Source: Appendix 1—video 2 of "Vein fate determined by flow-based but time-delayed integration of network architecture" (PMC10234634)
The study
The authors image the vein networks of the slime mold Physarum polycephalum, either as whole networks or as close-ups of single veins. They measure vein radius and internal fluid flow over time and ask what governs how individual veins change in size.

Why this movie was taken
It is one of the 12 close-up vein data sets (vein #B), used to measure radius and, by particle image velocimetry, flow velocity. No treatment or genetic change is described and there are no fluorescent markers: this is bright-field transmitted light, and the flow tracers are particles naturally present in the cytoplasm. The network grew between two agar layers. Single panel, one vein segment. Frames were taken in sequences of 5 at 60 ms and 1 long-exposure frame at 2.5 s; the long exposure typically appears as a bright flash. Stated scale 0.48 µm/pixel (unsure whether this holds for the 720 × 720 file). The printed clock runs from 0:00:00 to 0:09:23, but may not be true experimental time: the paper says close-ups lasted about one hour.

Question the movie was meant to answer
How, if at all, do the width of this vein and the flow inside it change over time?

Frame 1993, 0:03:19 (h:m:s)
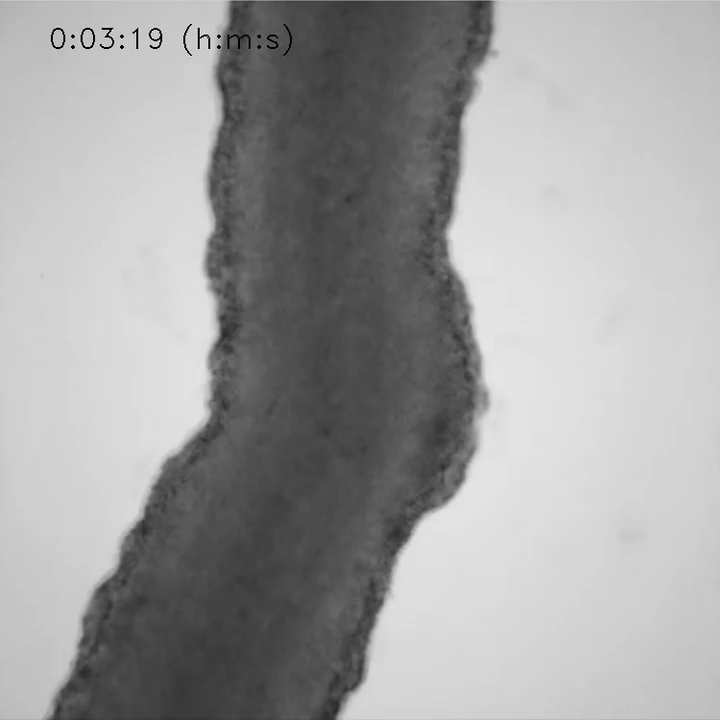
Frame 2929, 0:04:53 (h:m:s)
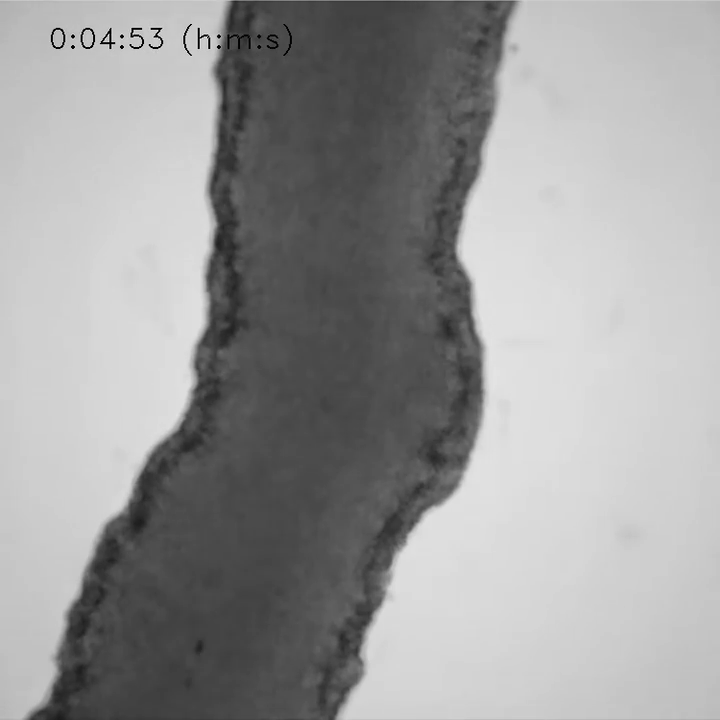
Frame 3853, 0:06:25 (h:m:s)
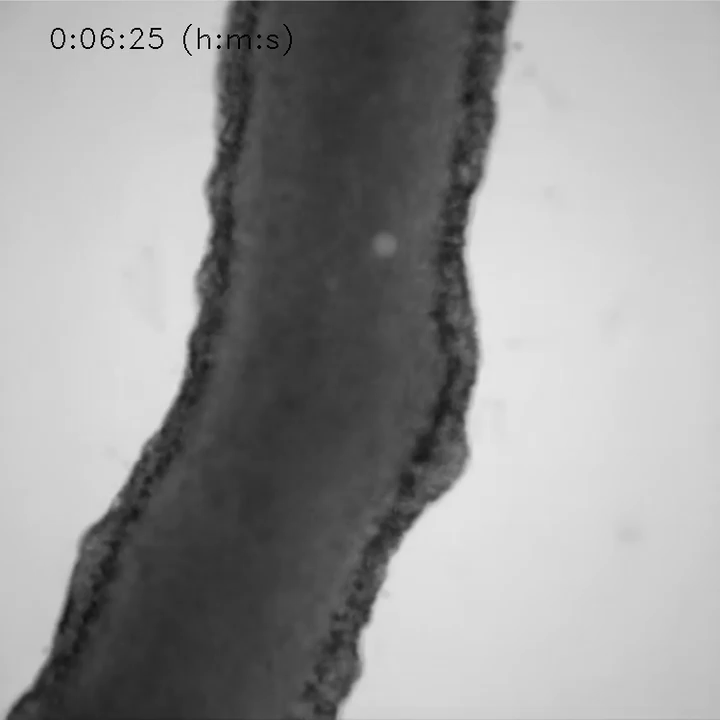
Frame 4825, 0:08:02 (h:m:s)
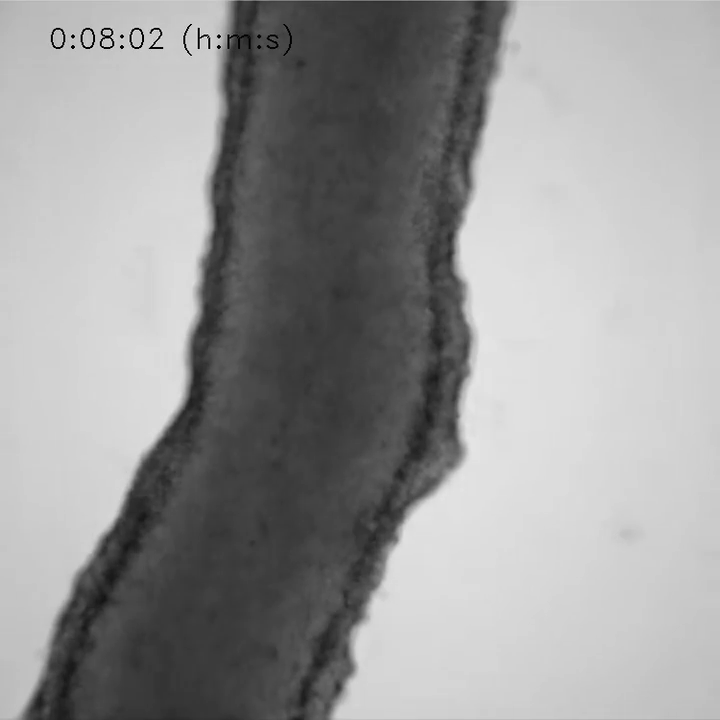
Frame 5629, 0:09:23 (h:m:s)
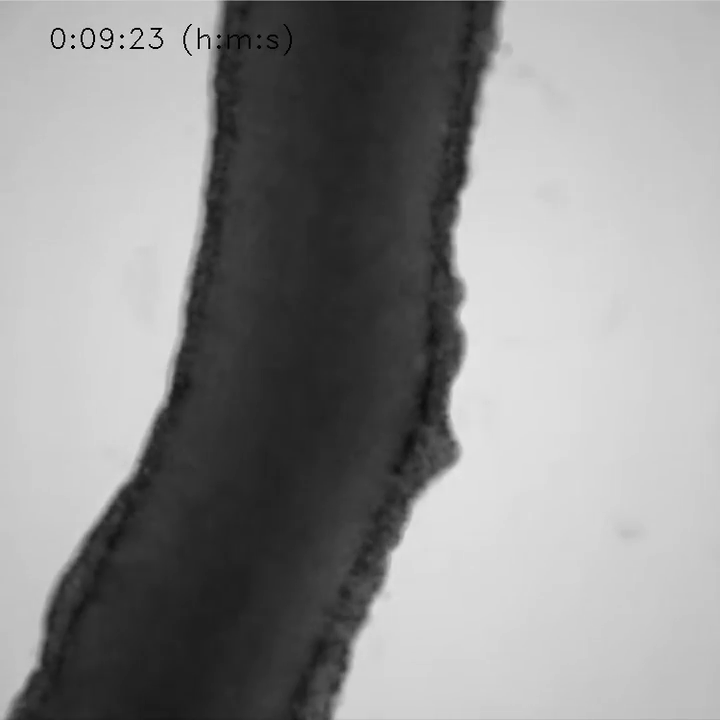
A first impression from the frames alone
The wall switches from thin, dark and smooth to thick and granular or layered at each turning point of the slow width envelope. Seen: the wall is a thin, dense, smooth rim at frame 2252, on the outer flank at 3699, and at 4664. It is thick, granular or two-layered soon after, at frames 2573, 3853 and 4825. Each switch falls where slow widening ends or the vein starts to draw in. The first two coincide with missed width pulses (about frames 2380-2480 and 3750-3850), and the kymograph edge becomes paler and more rounded then. Inference: the cortex may repeatedly lose tension or swell by taking up fluid, which would stop dilation and disturb the local beat. The notes describe wall thickness and slips separately, but not this recurrence. Three events could be coincidence, and pulse phase or focus can also change apparent rim thickness.

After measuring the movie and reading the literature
Slime-mold vein wall slowly thickens and thins
In one slime-mold vein, the visible wall on both sides slowly thickened and thinned four times, over roughly nine to thirteen pulses each time, but this was not seen to recur in any other movie and its cause is untested.

The test the first reader asked for, thickness at matched pulse phase, partly refutes the finding. Two of the three frame pairs compare a narrow with a wide phase of the pulse, and the wall thickens by about 3-9 px in ordinary pulses. A true switch is seen in one of three events, where the left wall splits into two layers near frames 3781-3801. One thickening occurs while the vein is still widening, so the claimed link to turning points is not general.

Something slower survives. Sampled at each pulse's narrowest point, wall thickness rises four times: maxima near frames 1851, 2801, 4001-4091 and 4891, with thinner walls between. All four wall patches follow the curve (r = 0.76-0.87), and matched frames show it by eye. Spacing is irregular, about 850-1310 frames. The spectrum peaks at 1113 frames, about 11 pulses, with surrogate p of 0.014, but this rests on four cycles and analysis choices of mine. An agar speck gives no sign of defocus, but it is a weak control.

The four longest pulse intervals all fall on thickening phases. That is suggestive only: p is 0.045, 0.059 or 0.085 depending on the test, and the cutoff was chosen after looking.

From trough 3511 to 4001 mean outer width goes from 289 to 285 px, while the wall-area proxy rises 50% in the lower section and 26% in the upper. Channel width was computed by subtracting the wall, so its narrowing is not separate proof. Transfer of material from channel to wall by gel-sol conversion is a reasonable inference. It is untested, as is the proposed loss of tension; neither flow, depth nor actin was measured. Flattening of the vein between agar layers remains possible.

The result does not extend to other veins. None of five other movies shows a recurrent slow cycle. Only two had walls clear enough: #C thickens in phase with its width over seven oscillations, and #D makes one large excursion in which outer width also changes. 

The source paper plots the slow radius undulation of #B, but I found no wall-thickness series in the passages read; Appendix 2-figure 1 and other figures stayed unopened. The nearest other opened paper describes tube actin within single beats. What is left as possibly new is one phase-matched record of four slow wall thickenings in one vein. I score it as a new case of a known kind.

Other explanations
1. Pulse phase alone: accounts for 2 of 3 original pairs; does not explain the trough-matched curve. About 5% as the whole explanation.
2. Projection change, from flattening or rotation of a non-circular vein between agar layers: no depth information, and the vein bends and straightens. Against rotation, all four patches rise together; symmetric flattening is not excluded. About 25%.
3. Focus or illumination drift: speck contrast has no step (weak control) and sampled background stays at 209-213. About 5%.
4. Aperiodic wall growth coupled to slow remodelling, with four rises resembling a cycle by chance: spacing varies 850-1310 frames and the surrogate test had analyst choices. About 15% as a distinct account; periodicity itself has about a 35% chance of being accidental.
5. Missed beats falling on thickening by chance: p = 0.045-0.085 depending on test, so entirely possible.

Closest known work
Nearest opened, same vein: PMC10234634 (source; passages and two figures). Same: slow #B radius undulation. Different: no wall-thickness or channel-width series found.

PMC13635908 (opened, passages): actin in Physarum tubes. Same: the tube wall's circumferential filaments stretch and shorten with each beat. Different: no slow multi-beat wall cycle; it argues against actin disassembly driving the beat. It cites older ultrastructure and cyclic-tension papers that I did not open.

Search listings only, not opened: PMC4057197 and PMC6688797 (active poroelastic models), PMC6478327 (endoplasm flow), PMC8782570 (contraction modes).

Gel-sol interconversion in Physarum is established knowledge, recalled here, not tested. Eight searches listed no slow wall-thickness cycle, but most older Physarum literature is outside this collection. Left as possibly new: only the trough-matched, four-rise wall-thickness record in vein #B.

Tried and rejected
Original frame pairs as evidence: 2 of 3 not phase-matched. A sharp switch: only 1 of 3 events has an abrupt local step. Thickening at every width turning point: fails for 1371-1851. First inner-edge metric: failed at low contrast, replaced. Texture as granularity: no consistent step. Missed-beat link: borderline, post hoc cutoff. Recurrence in #C: thickness-width r = 0.73, no clear slow cycle over 7 oscillations. Recurrence in #D: one excursion. The inward indentation near frame 4721 is a separate local event and was not pursued.

